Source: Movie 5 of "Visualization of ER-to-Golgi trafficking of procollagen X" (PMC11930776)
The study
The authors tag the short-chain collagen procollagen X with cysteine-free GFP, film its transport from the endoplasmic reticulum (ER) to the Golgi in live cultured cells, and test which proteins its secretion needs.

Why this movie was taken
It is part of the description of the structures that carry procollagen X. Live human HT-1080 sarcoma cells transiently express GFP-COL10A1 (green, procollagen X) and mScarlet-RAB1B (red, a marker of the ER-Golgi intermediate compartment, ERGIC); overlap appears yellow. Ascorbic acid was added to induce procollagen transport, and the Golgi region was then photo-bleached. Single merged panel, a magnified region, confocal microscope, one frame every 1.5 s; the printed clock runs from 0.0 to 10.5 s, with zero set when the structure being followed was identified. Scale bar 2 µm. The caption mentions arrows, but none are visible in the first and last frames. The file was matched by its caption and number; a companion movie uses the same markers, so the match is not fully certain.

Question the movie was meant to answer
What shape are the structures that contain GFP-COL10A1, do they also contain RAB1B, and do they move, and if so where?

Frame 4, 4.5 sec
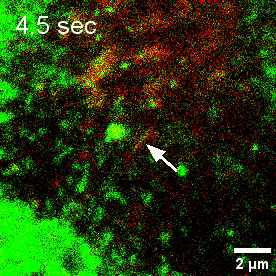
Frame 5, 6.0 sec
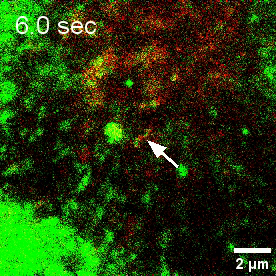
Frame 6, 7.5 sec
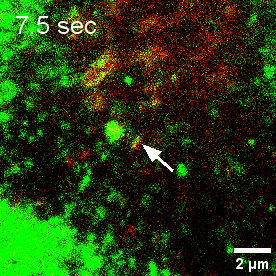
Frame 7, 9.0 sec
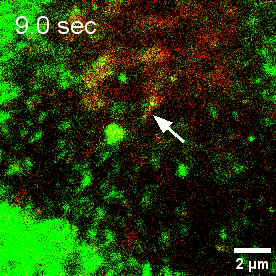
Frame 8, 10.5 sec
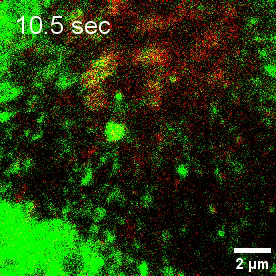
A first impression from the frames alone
The contact spot brightens in both markers, then both fall with no lasting cargo gain. Seen: at 9.0 s the carrier tip overlaps a pre-existing mixed spot that brightens in both markers. At 10.5 s the tubule is gone and both signals have fallen. Known: delivery into a compact membrane should leave extra cargo. Inference: the carrier may touch and pass on, fuse and let cargo spread quickly through a larger compartment, or leave focus. The joint loss of a membrane marker and a luminal cargo favours passage or focus loss over local fusion, but a single interval cannot decide.

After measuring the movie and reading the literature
Collagen carrier overlaps a spot, then vanishes
In the one event filmed, a collagen-carrying tubule lies over a bright spot at the edge of a RAB1B-rich patch for one frame, so their brightness roughly adds, and one frame later it is gone with no extra collagen left at that spot; the movie cannot tell fusion and spreading from moving away or leaving focus.

This is one event in one cell. A thin tubule carrying procollagen X and RAB1B approaches a RAB1B-rich patch. The first reader noted that a spot at the patch's corner brightens in both colours at 9.0 s and that both fall at 10.5 s. What the tubule does next is untested: the file has no depth, no later frames and no cis-Golgi marker.

The observation holds. Over a 9x9 pixel window, procollagen X runs 83, 120, 69 and RAB1B 101, 134, 93 at 7.5, 9.0 and 10.5 s; under 1% of comparable windows change as much in both colours. Drift is below 0.2 pixel in green and a stable neighbouring spot does not dim beyond noise.

The brightening needs no response from the spot. The parked carrier at 7.5 s holds about 7-10 thousand display units of each colour, and the tubule-plus-spot region at 9.0 s about 4-10 thousand above its earlier level, depending on the mask. Simple overlap is enough, though not proved.

At 10.5 s there is no local excess. Adding the carrier's cargo to the last frame artificially would lift the compact patch to 2.8 standard deviations above its earlier frames; the real value is -1.1. The same injection is undetectable over a wide patch (1.1), so fusion followed by spread is not excluded. The whole RAB1B area is in fact raised by about two standard deviations, against my preferred reading, although it was higher still at 9.0 s and other green bodies move through it.

Two further results pull in different directions. No two-colour object of similar strength appears elsewhere at 10.5 s, which disfavours sideways departure. And procollagen X at the spot falls below its earlier level, more than at any of 24 other persistent spots, so loss from the spot, by removal, movement or local focus change, is possible but rests on one frame chosen after the fact. Departure or focus loss is slightly preferred, at about 55%; fusion with spread is about 32%.

Among companion movies, Movies 2 and 4 clearly lose the arrowed carrier from its last site within one interval, Movie 6 weakly, and Movies 1 and 3 cannot be tested. In none was contact with a mixed spot tested.

In the passages read, the source paper reports the tubules but not the aftermath of arrival; Figures 1-4 do not plot it, and Suppl. Fig. 4 was unavailable. The nearest opened paper describes procollagen IV carriers merging with the Golgi. Interest is low.

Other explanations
1. Fusion with spread through a larger compartment: about 32%. For: an injection of the carrier's cargo over the wide patch is undetectable (z 1.1); whole RAB1B area up, though it was +26k already at 9.0 s and holds other moving green bodies; in Movie 2 the parked vesicle is lost (14.4k to 3.1k) while a larger box stays about 6-7k above its start. Against: no gain in the compact patch.
2. Local fusion with all cargo kept in spot or compact patch: about 3%, against the injection test.
3. Contact that removes cargo from the spot: about 7%. For: the contact spot falls most of 25 (0 of 24 others as far) and z is -2.5. Against: one frame, post hoc choice, no departing object seen; the spot may itself have moved or lost focus.
4. Noise, drift or bleaching: about 3%. The tubule outside the spot is +5.2k/+5.3k with sd 0.5-0.8k.

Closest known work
PMC10511052 (opened in passages) is nearest: same laboratory, cells and bleaching design with procollagen IV; vesicles merge with the Golgi and Golgi GFP starts to refill at about 1.5 min, full at about 4 min. Same: delivery judged by arrival. Differs: vesicles without RAB1B until the Golgi, and no single-event budget in the passages read.
PMC10950332 (opened in passages): yeast ERGIC puncta contact ER exit sites for 2-3 s and dissociate. Same: seconds-long contact. Differs: organism, partner, volume imaging.
PMC7390636 (opened in passages): RAB1 tracks with cargo carriers towards the Golgi. Same: marker and direction. Differs: other cargoes; downstream fusion is discussed as possible.
PMC8999060 (not opened, search result only): compares kiss-and-run models within the Golgi.
Left as new: only a rough cargo budget for one tubule's arrival, which does not decide a mechanism.

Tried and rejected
Drift, whole-frame bleaching, saturation: too small. Departing two-colour object at 10.5 s, including along the line of travel: none comparable; the metric does find the parked carrier (83 against 32). Its 9.0 s value (176) is arrow-contaminated and unused. Wide-area cargo gain: no power by injection. My first description of the spot's dimming as 1 of 25 controls was wrong: the one was the contact spot itself. A precise match of the carrier budgets was also too strong: mask choice gives broad overlapping ranges. Movies 1 and 3 dropped for covered end points; some Movie 4 sums are arrow-contaminated.

